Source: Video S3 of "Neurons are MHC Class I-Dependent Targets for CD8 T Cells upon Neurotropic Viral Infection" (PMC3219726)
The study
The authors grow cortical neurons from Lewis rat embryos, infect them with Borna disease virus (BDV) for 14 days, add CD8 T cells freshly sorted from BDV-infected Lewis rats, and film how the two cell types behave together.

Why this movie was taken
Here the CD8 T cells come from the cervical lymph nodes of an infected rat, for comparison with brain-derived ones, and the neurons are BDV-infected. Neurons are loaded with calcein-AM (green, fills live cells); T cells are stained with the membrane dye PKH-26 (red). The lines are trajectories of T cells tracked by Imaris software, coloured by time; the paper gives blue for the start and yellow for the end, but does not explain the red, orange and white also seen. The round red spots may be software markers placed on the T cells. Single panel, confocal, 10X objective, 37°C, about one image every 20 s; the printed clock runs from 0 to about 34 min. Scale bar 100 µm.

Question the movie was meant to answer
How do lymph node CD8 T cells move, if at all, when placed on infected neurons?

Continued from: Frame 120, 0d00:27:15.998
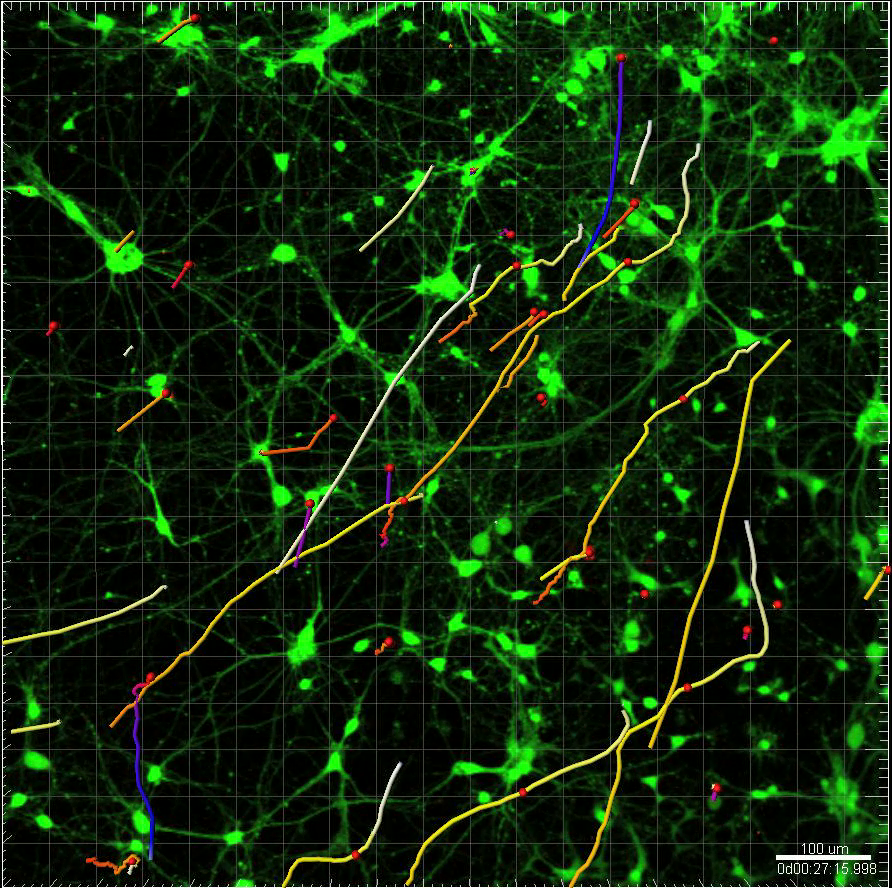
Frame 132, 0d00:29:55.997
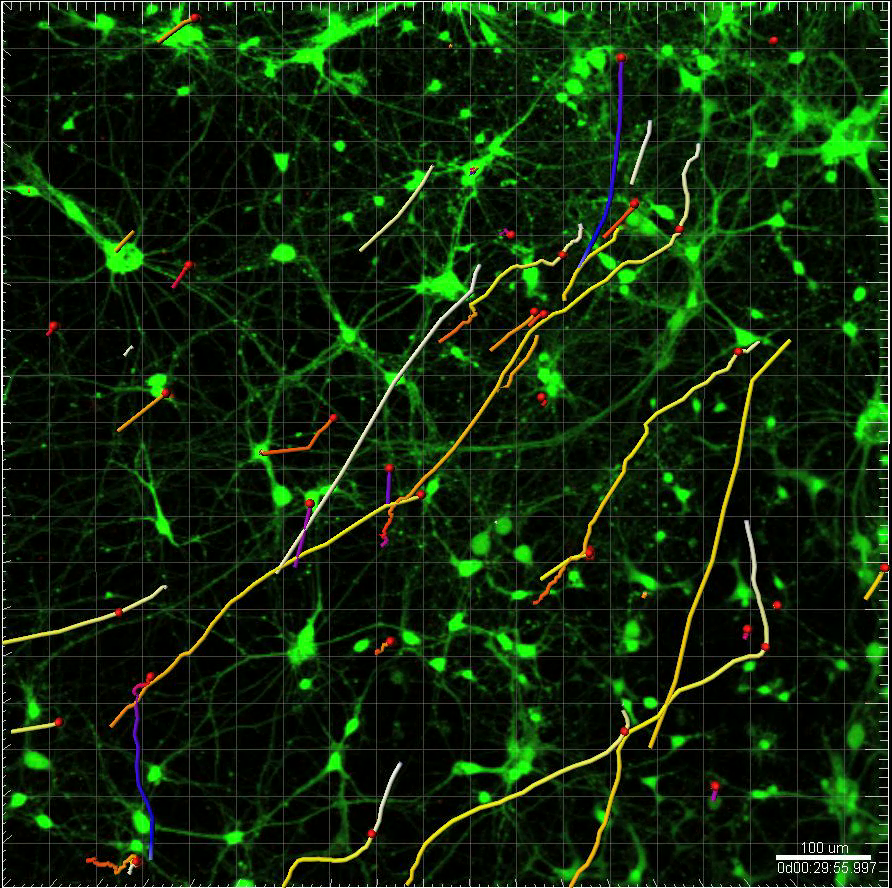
The loosely held T cells are still carried along, and the stream has not weakened everywhere. The seven drifting cells cover about 19 to 125 µm in 2.7 minutes, or roughly 7 to 47 µm/min. Three have slowed, one of them almost to a stop at the end of its path, but the others keep or exceed their earlier pace. A newly marked cell covers about 106 µm at about 54 µm/min, and another runs about 51 µm in 40 seconds before it stops. Slowing is therefore better explained by each cell's grip, or by local flow, than by a general fading of the current. The movers still share a broad heading, and the paths of several that lie hundreds of micrometres apart turn the same way ahead, which a veering current explains better than separate cues from the neurons beneath.

One T cell slows as it comes beside a neuronal soma, after covering most of its distance early on. It might be scanning or recognising viral antigen, but others slow without a soma nearby, so simple sticking is as likely. More than 20 cells remain anchored. That neuron and the rest retain calcein, with no visible lysis.

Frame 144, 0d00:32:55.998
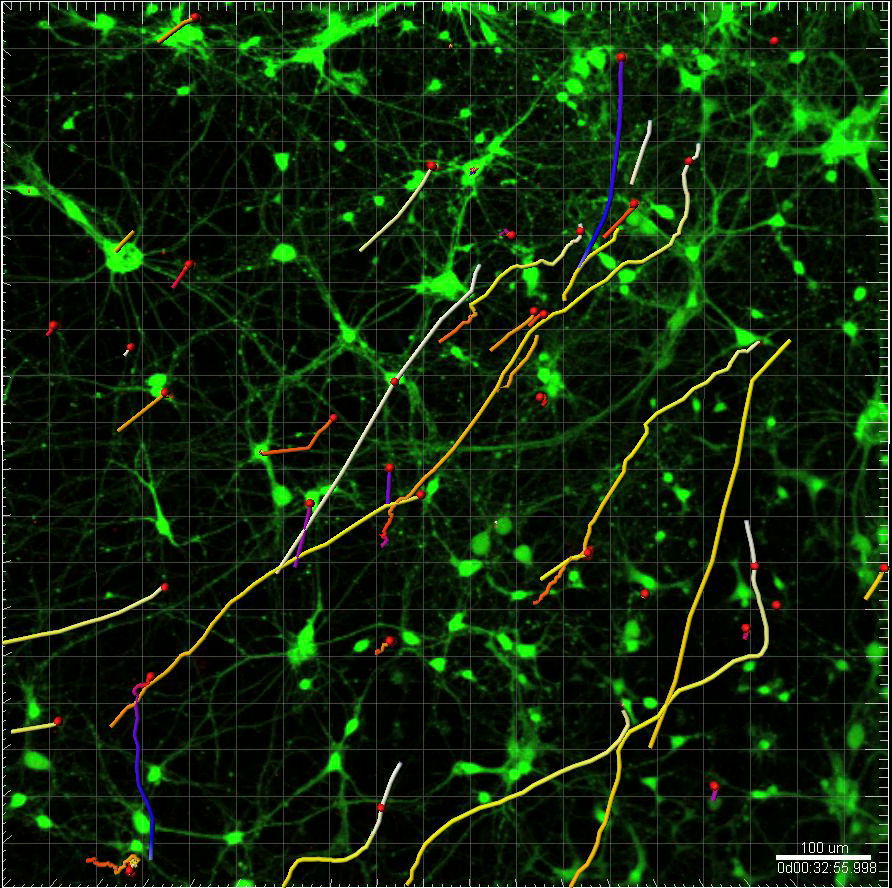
The loosely held T cells are still being carried, unevenly and one by one arrested. Four tracked cells advance about 30 to 85 µm in three minutes (roughly 10 to 28 µm/min). One creeps, then accelerates to about 40 µm/min in the last 40 seconds. A newly marked cell covers about 115 µm in two minutes, too fast for typical crawling, then stays at its path's end; another, after some 55 µm more, has also stopped. Cells on one side of the culture head diagonally and those on the other turn almost at right angles to its edge, so the single veering current I proposed was too simple. Local flow or grip must differ.

One T cell does not fit drift at all. The cell that has lingered beneath a soma for about ten minutes now moves roughly 12 µm back, against the general heading. Active crawling explains this best.

The T cell beside another soma creeps about 20 µm more along its edge and is then marked only on and off. It may still be there, but neither recognition nor departure is shown. A further cell overlies a soma, though its drawn path continues straight past. The neurons retain calcein, with no visible lysis.

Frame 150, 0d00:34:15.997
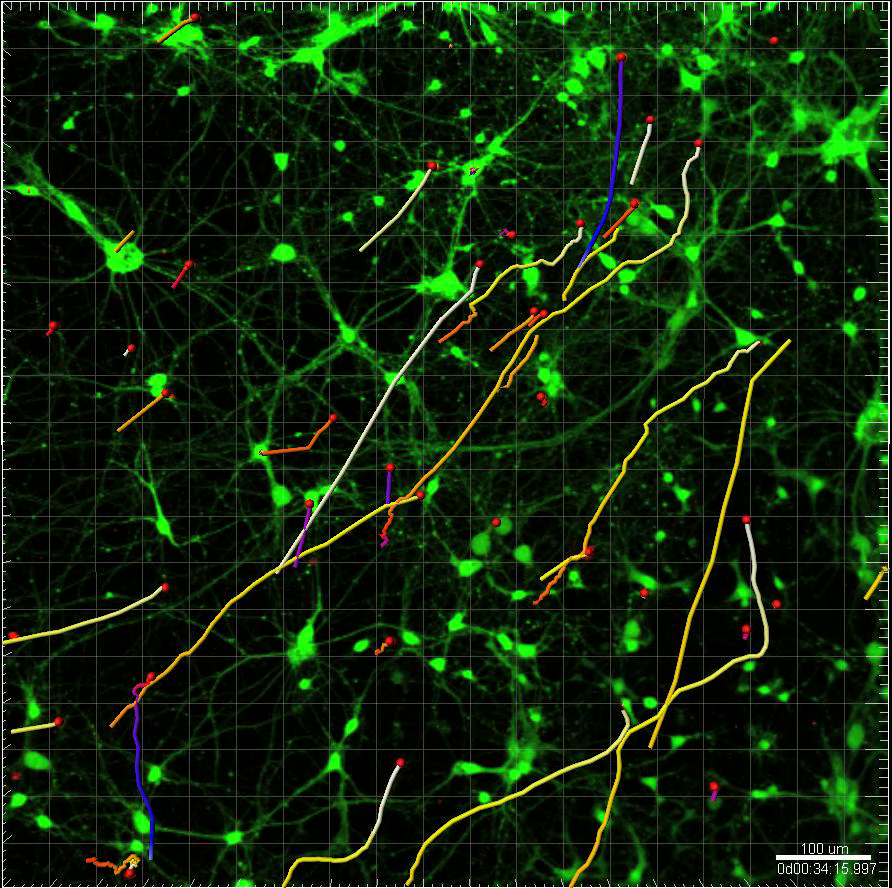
The last moving T cells are still being carried rather than searching as the movie ends, but most T cells are at rest. The cell over a soma sweeps on about 150 µm within 80 seconds, slowing from over 130 to about 28 µm/min, so that contact was only a passing one. Two others, far apart, cover about 50 µm each (near 37 µm/min), while two slower cells manage about 20 and 7 µm, and a newly marked cell runs the same way at over 40 µm/min. All advance toward the same edge of the culture, so current against uneven grip explains the spread better than separate searches.

Across 34 minutes the usual course for these lymph node T cells is to arrive, be carried for seconds to minutes, and then stay put. Some 27 are held at the end, 17 of them for more than ten minutes. Only about a fifth of the held cells lie within 10 µm of a soma, close to what random placement would give, so their arrest does not point to the cell bodies; contact with neurites is not ruled out. Two somata carried a marker on and off for about half an hour, and whether those are engaged T cells is unresolved. The neurons keep their calcein and neurites, so no lysis is visible; slower injury would not show here.

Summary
A CD8 T cell needs adhesion to crawl over a neuron, and viral peptide on MHC class I to stop and form a killing synapse. These lymph node T cells mostly arrive, are carried for seconds to minutes, and then stay where they catch. The first two race at 200 to 350 µm/min, fall to about 20 or less within two minutes, and come to rest. Later arrivals run tens of micrometres and stop. From about 13 to 18 minutes a few waver along at about 4 to 10 µm/min, within crawling range. From about 19 minutes roughly ten scattered cells run on broadly shared headings across neurites, mostly at 10 to 70 µm/min and one near 200, and some still move at 34. Meanwhile the anchored population grows to about 27, and 17 of these have held still for over ten minutes. Fluid drift against variable grip explains the runs best. The neurons keep their outlines and neurites, so no lysis is evident. Slower or non-lytic injury would not show.

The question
The movie answers partly. At the end about 27 of the marked T cells are held and about six are moving; the movers make long, loosely parallel runs that ignore neurites and pass somata. The 10:15 frame shows early arrest; 22:35, 27:15 and 34:15 show scattered cells advancing toward the same side while held neighbours stay put. Arrest does not favour somata: 22% of held cells lie within 10 µm of one, against 18% of the area. Two somata carried flickering markers for about half an hour, and these may or may not be engaged T cells. In the companion films, brain-derived cells on infected neurons make few long moves (about 8% of tracks exceed 50 µm net, against about 44% here). Brain-derived cells on uninfected neurons move in scattered directions, unlike the shared headings here. These are single films tracked automatically, so the contrasts are suggestive. Passive drift is my inference, as no flow tracer is present, so the long runs should not be counted as active motility without a control.

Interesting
1. Some T cells stay held while others drift past nearby. They may differ in integrin activation, or the surface may be unevenly sticky. I am confident of the difference, not its cause. Integrin blockade, activation-marker staining and MHC class I blockade could separate adhesion from recognition.

2. One cell does not follow the stream. It advances about 45 µm in seven minutes, shuffles within about 10 µm beneath a soma for some ten minutes, then moves about 12 µm back against the common heading. I am fairly confident it crawls; the wavering cells that share the heading are less certain. Fixed T cells or inert beads in the same dish would reveal drift, and actin inhibition would test for crawling.

3. Many somata dim by about 30% by 22 minutes, then brighten together within one image at about 23:36 and fade again. Dye leaking from dying cells would not return, so bleaching with a refocus or brightness step is likeliest. In the companion film of brain-derived cells on infected neurons, calcein beading becomes widespread mainly after about 30 minutes, so this recording is barely long enough to exclude it. A longer film with a death dye, plus cultures without T cells, would test it.

